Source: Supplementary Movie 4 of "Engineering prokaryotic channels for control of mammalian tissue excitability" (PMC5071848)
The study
The authors express small bacterial voltage-gated sodium channels (BacNav) in mammalian cells, including human fibroblasts and neonatal rat cardiomyocytes, and test what this does to electrical excitability and action potential conduction.

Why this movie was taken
It belongs to the regional ischaemia experiments. A 12 mm round glass coverslip is laid on the centre of a 22 mm cardiomyocyte monolayer; the white dashed circle presumably marks it. The caption does not say whether these cells carry BacNav; they are probably untransduced controls. Cells are stained with the voltage-sensitive dye Di-4-ANEPPS, paced at 1 Hz and optically mapped at 37 °C every 1 min during ischaemia (504 fibres, 20 mm hexagonal array, 750 µm spacing, 2.4 kHz). Colour shows the optical voltage signal; no colour scale is visible, but blue is probably rest and warmer colours depolarisation. The movie opens with a title card. The printed clock is in seconds and may restart if there are several clips; the ischaemia time of each is not known from the frames supplied.

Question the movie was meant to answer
How does electrical activity spread through the covered centre and the uncovered surroundings during regional ischaemia?

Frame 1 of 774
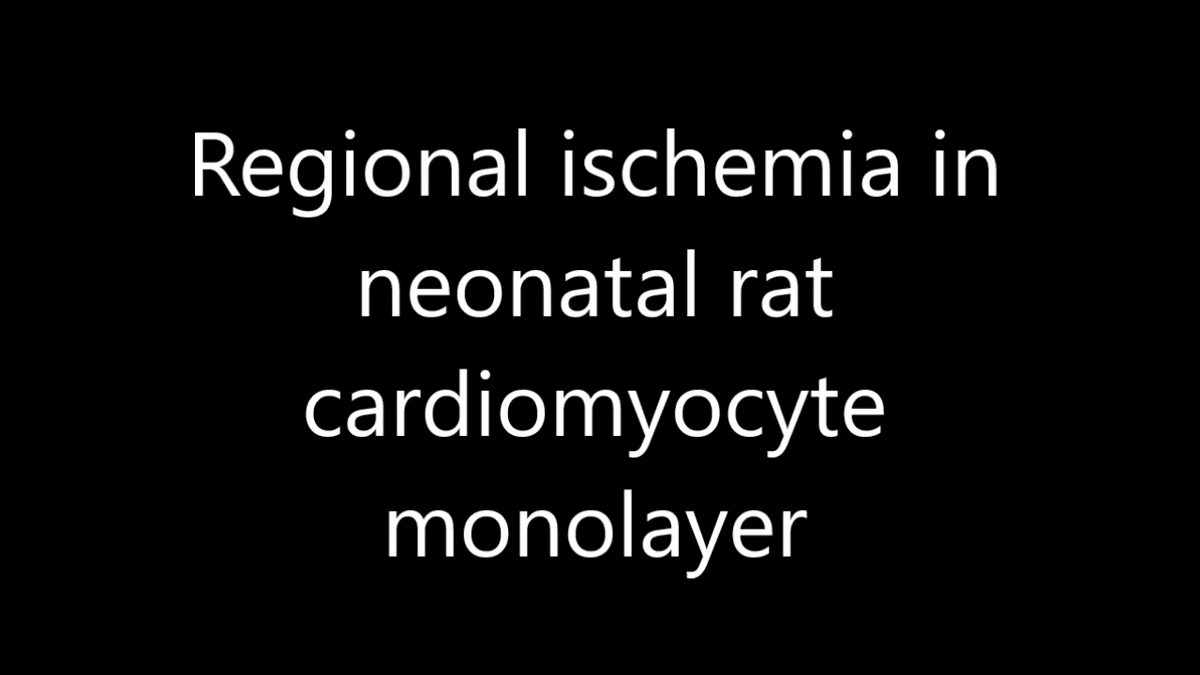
The system is a sheet of neonatal rat ventricular-type cardiomyocytes, electrically joined by connexin gap junctions so that it behaves as one excitable tissue. In healthy sheets, a paced cell fires when its voltage-gated sodium channels open. The inward current depolarises it and spills through gap junctions to bring its neighbours to threshold, so a wave travels outward. L-type calcium current then sustains the plateau, potassium currents repolarise the cells, and sodium channels recover before the next 1 Hz stimulus.

The coverslip should cut the central cells off from fresh oxygen and substrate and trap their waste. In other ischaemia models, ATP falls, acid and extracellular potassium rise, and ATP-sensitive potassium channels open. Partial depolarisation then inactivates sodium channels, while gap junctions may later uncouple. I would therefore expect slowed conduction, shortened action potentials and eventually block under the cover, with the uncovered rim still conducting. That border could favour re-entry, and Di-4-ANEPPS, which reports membrane voltage, should show whether waves cross the centre or detour around it.

The tissue's present state is unknown: this frame is only a title naming regional ischaemia in a neonatal rat cardiomyocyte monolayer, so it shows neither activity nor injury.

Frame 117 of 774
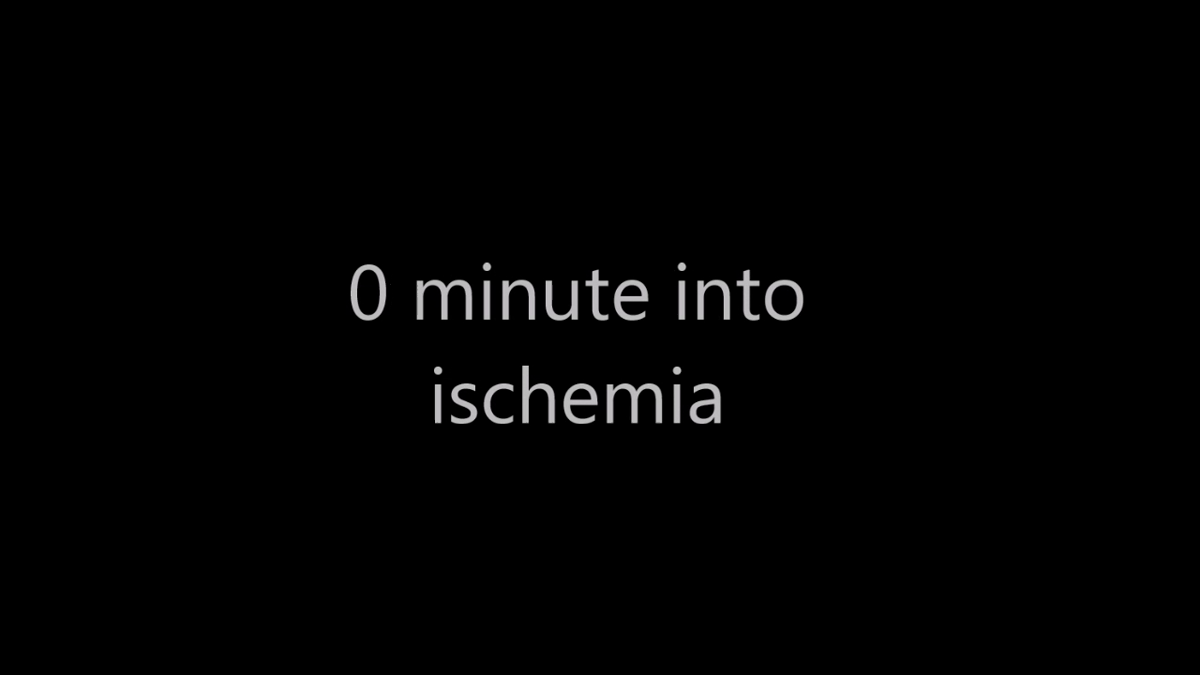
The monolayer is about to be shown at the start of the insult: the card reads "0 minute into ischemia", so the next recording should serve as each region's own baseline. No cells have appeared yet, so nothing about their activity or health can be read from this interval.

At this moment the cardiomyocytes under the coverslip have presumably only just lost exchange with the bath. They should still hold near-normal ATP, pH and potassium gradients, with sodium channels available and gap junctions open. I would therefore predict that a paced wave crosses the covered centre about as fast as the rim. If it already slows or breaks at the cover's edge, that would point to something other than metabolic decline, such as mechanical damage from laying the glass down or a pre-existing gap in the cell layer. The card also settles part of the timing: the clips are labelled by ischaemia time.

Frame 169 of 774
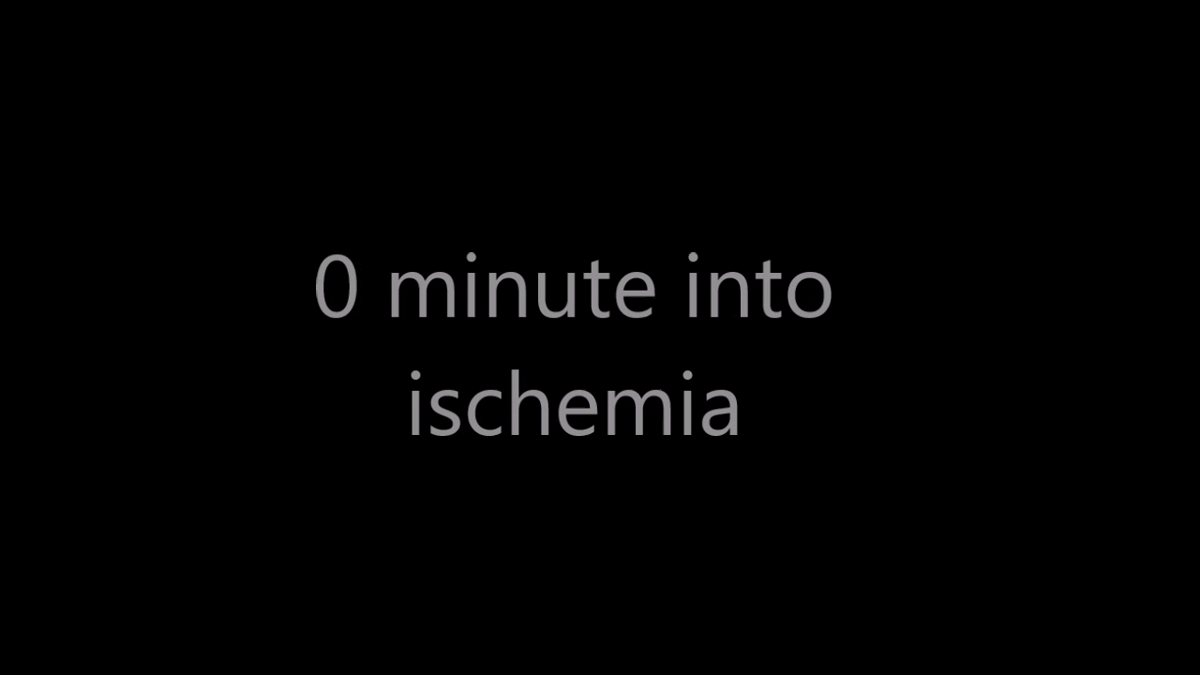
The cardiomyocytes are still out of view: the "0 minute into ischemia" card fills this whole interval and is only now fading, so the monolayer's voltage has not been shown and the baseline prediction is untested. Nothing here says whether the covered cells are excitable, and the card's fading carries no information about the tissue.

When the recording appears, the most useful test will be whether the wavefront keeps its shape and speed as it passes beneath the coverslip. An unbroken front would suggest that sodium current and gap-junction coupling are still sufficient there. Signal height alone would be a weaker guide, because Di-4-ANEPPS reports relative voltage changes, and the glass or uneven staining could alter fluorescence without any change in the action potential. Conduction timing is much less sensitive to those effects.

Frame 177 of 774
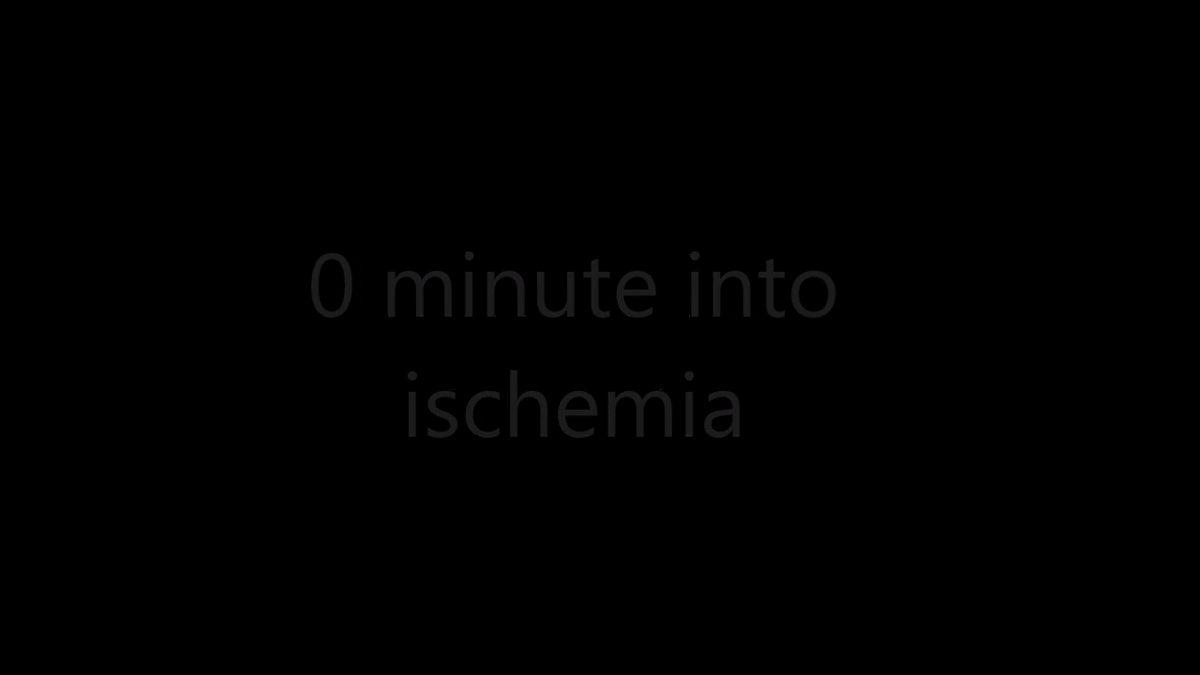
The cardiomyocyte monolayer has still not been shown: the "0 minute into ischemia" card has almost faded out, and no voltage signal from covered or uncovered cells has appeared behind it. The dimming belongs to the title, so it says nothing about repolarisation, loss of excitability or injury, and the prediction of near-normal conduction under the coverslip at time zero remains untested.

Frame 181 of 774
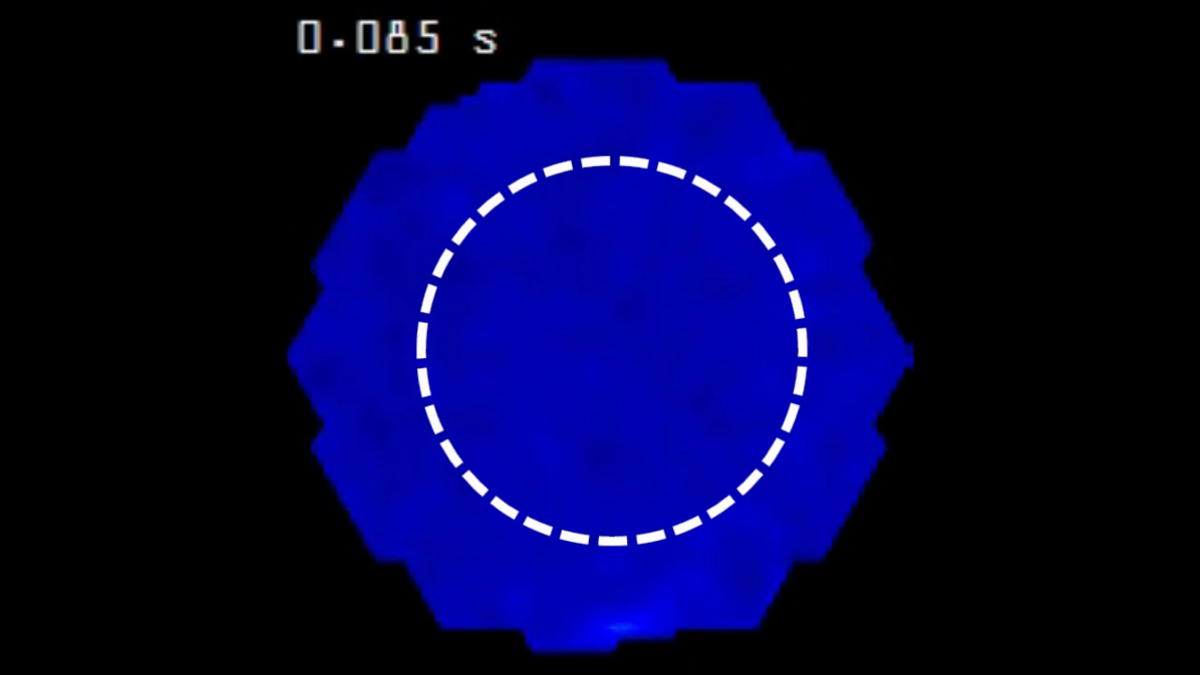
The cardiomyocyte sheet is at rest between beats, and a paced beat may be about to start at one edge of the uncovered rim. Di-4-ANEPPS reports a low, nearly even signal across the rim and under the coverslip at 0.085 s, except for a small, slightly raised patch at that edge. If this is the stimulus site, cells there may be on their way to threshold, where their sodium channels will open while gap junctions drain some of the current into resting neighbours. One frame cannot show that the patch is rising, so a noisy edge fibre or a steady local signal remains possible; outward spread would settle it.

The even signal does not prove that covered and uncovered cells share a resting potential, because the dye reports only relative voltage. The dashed circle spans about 12 mm of the 20 mm field, supporting its reading as the coverslip. The patch lies roughly 2.5–3 mm outside it, so at typical neonatal rat monolayer speeds of 20–30 cm/s a wave starting there should reach the covered cells within 10–15 ms.

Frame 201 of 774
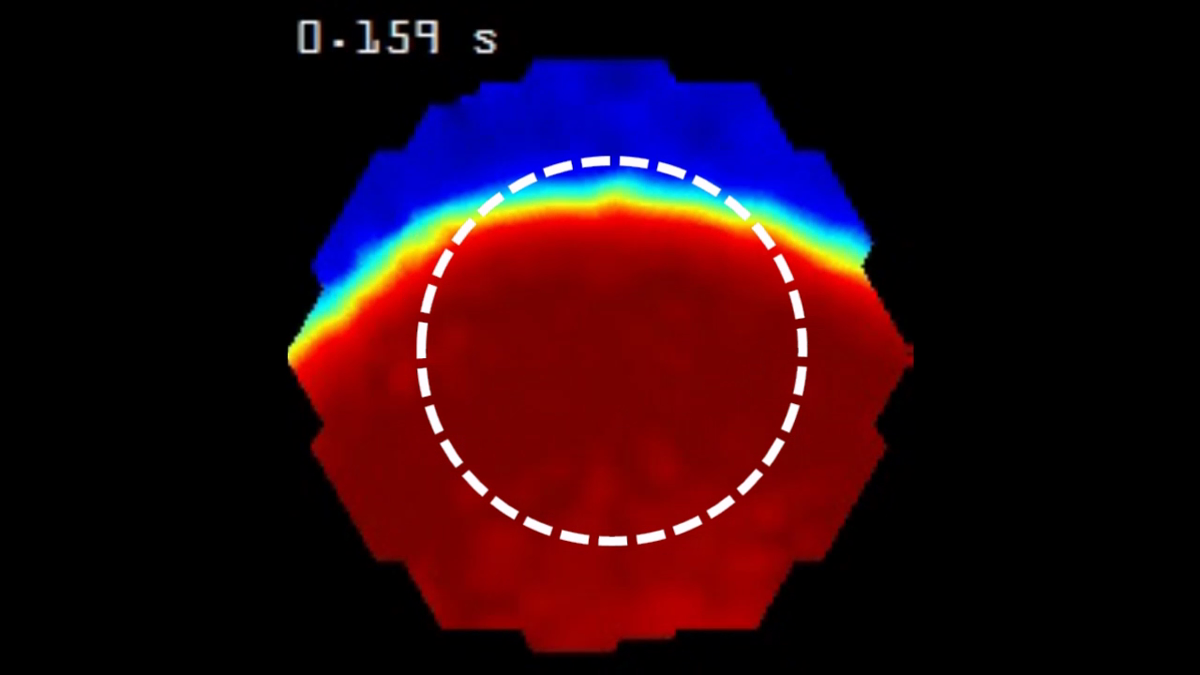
The paced beat has captured the monolayer, and the wave is crossing the covered cells almost as it crosses the uncovered rim, supporting the time-zero prediction. The edge patch did become the source, but it was still level at 0.089 s and rose clearly only by 0.097 s. The front reached the coverslip near 0.111 s, about 14 ms later. My 10–15 ms estimate therefore holds from the upstroke at the source, not from the faint patch at 0.085 s, which was probably not yet a response.

Inside the circle the front advances about 9 mm between 0.118 and 0.159 s, or roughly 22 cm/s without obvious slowing. It remains one smooth arc, with its rim portions at nearly the same distance from the source. Sodium current and gap-junction coupling are therefore probably still sufficient under the glass, with no sign of mechanical block at its border.

Cells behind the front remain depolarised, consistent with a plateau supported by L-type calcium current; only the far rim and a sliver of covered cells still await activation.

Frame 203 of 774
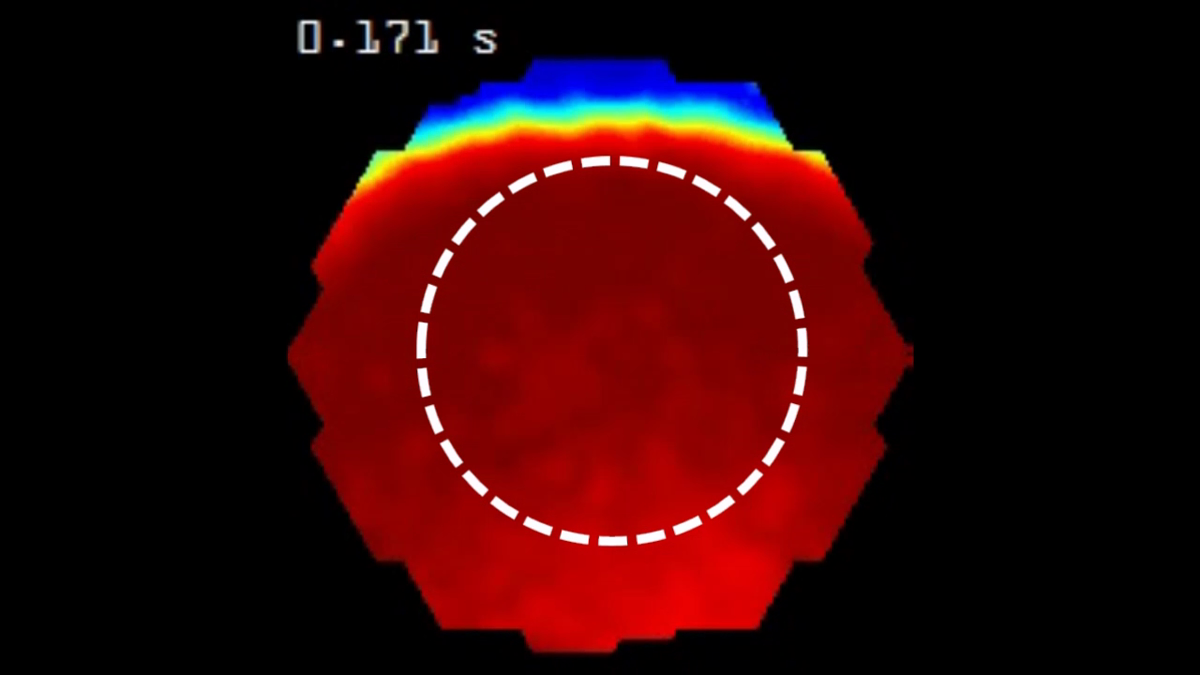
The paced beat has now activated every covered cell, and the wave has passed from under the coverslip into the far rim without a visible pause. At the middle of the front, activation advanced about 2.5 mm in 12 ms, roughly 21 cm/s. This is close to the 22 cm/s measured under the glass, so the covered cells probably supplied enough current through gap junctions to bring the uncovered cells beyond them to threshold. The arc remains continuous from flank to flank; its small ripples are near the fibre spacing and do not indicate local block.

The first cells to fire, near the stimulus site, now show a slightly lower Di-4-ANEPPS signal, probably because potassium current is beginning to outweigh fading calcium current. This early decline extends patchily into the covered area from the source side. It seems to follow activation order rather than the coverslip border, but full repolarisation is needed before comparing action potential duration.

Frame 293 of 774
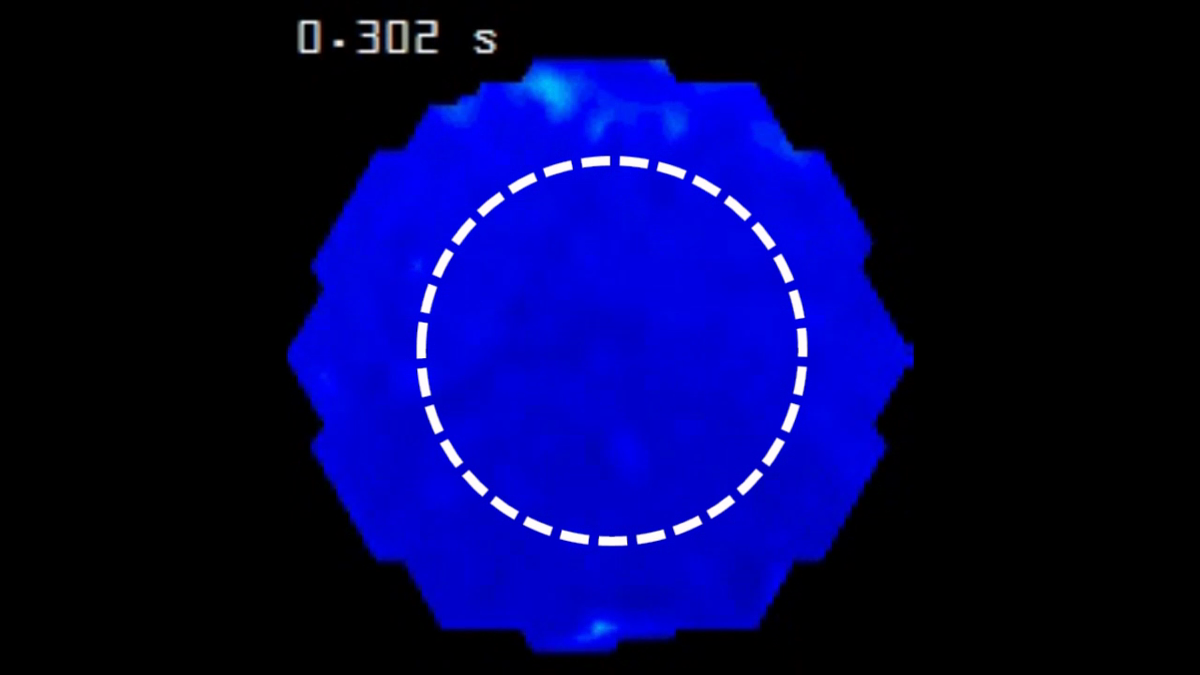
The monolayer has completed its action potential and returned close to rest, with no visible repolarisation failure under the coverslip. Recovery sweeps broadly from the stimulus side to the far rim. Source-side cells are already low at 0.229 s, the last-activated cells are still well depolarised at 0.241 s, and nearly all are near baseline by 0.294 s. Potassium current is probably outlasting fading calcium current in activation order. The gradient crosses the circle without a step, so it supports the earlier reading and gives no clear sign of selective shortening by ATP-sensitive potassium channels.

Recovery appears less spread out than the roughly 80 ms activation sweep, so late-firing cells probably have shorter action potentials. Gap-junction current from recovering neighbours could cause this without ischaemia. The faint residual signal in the far rim fits its late activation, though noise is possible.

The clock then restarts and the sequence repeats, down to the same local patches in recovery, so this is probably a replay rather than an independent beat.

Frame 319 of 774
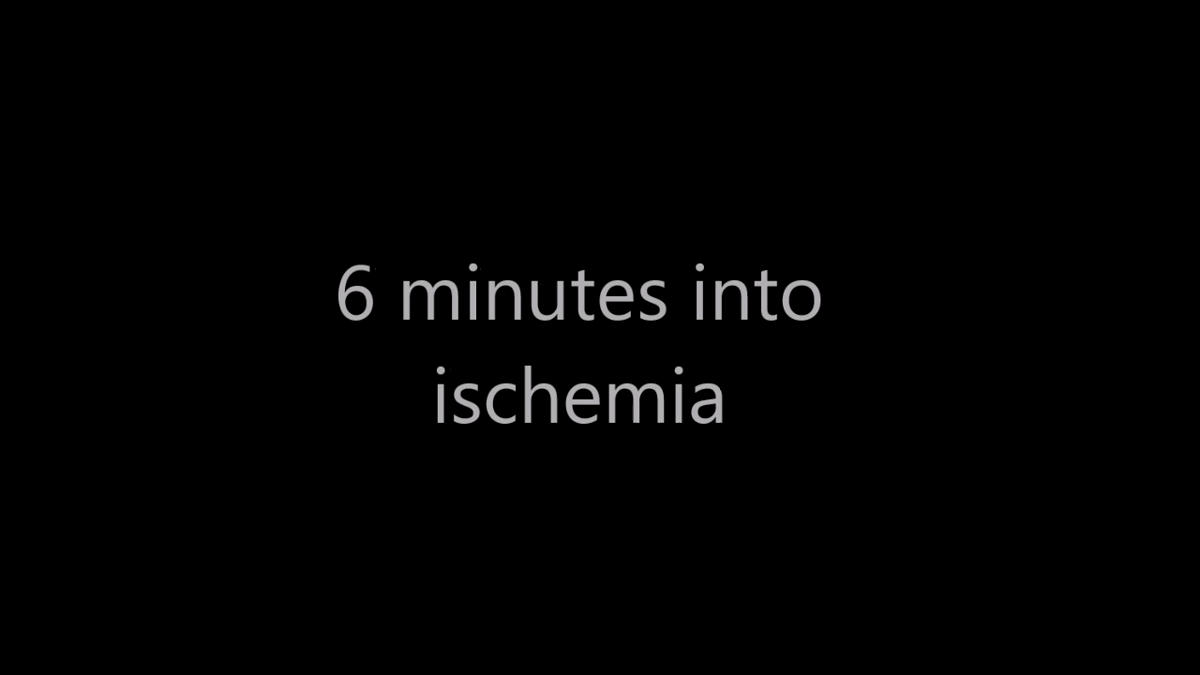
The covered cardiomyocytes have now had six minutes of restricted exchange, according to the new card, but their response has not been shown. The last view of the baseline beat left the sheet near rest, and the intervening minutes are skipped, so the onset and course of any change are unknown.

Oxygen in the thin fluid layer under the glass has probably been largely consumed. Over six minutes, small molecules and ions diffuse only about 1–2 mm, so exchange with the bath should spare just a border band inside the 6 mm radius circle.

Against the baseline of about 22 cm/s, lost sodium current or coupling should make the front lag under the cover while its rim portions run ahead, bending the arc backward. Opening of ATP-sensitive potassium channels should instead make the covered cells repolarise early. A small potassium rise alone could leave conduction nearly unchanged, or briefly speed it.

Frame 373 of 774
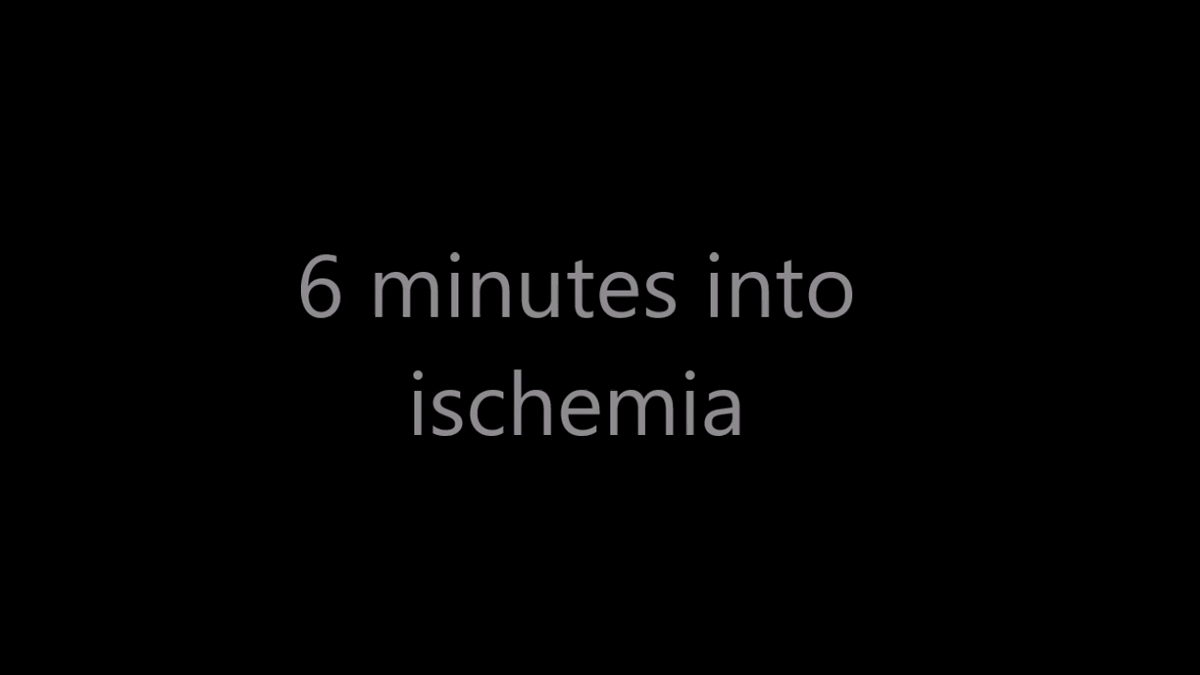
The cardiomyocytes remain out of view at six minutes of ischaemia. The card stays up through this interval and is only now fading, so neither conduction nor recovery under the coverslip has been tested, and the predictions made for this time point stand unchanged.

When the sheet appears, the uncovered rim should serve as its internal control. If covered and rim cells both conduct more slowly than the baseline of about 22 cm/s, a dish-wide cause such as cooling, dye phototoxicity or general rundown would be more likely than local ischaemia. Slowing confined to the circle would instead point to lost sodium current or coupling in the covered cells. The exit border will also be informative: weakened covered cells may supply too little current to excite the healthy cells beyond them, so the wave could stall there even if it crosses the centre.

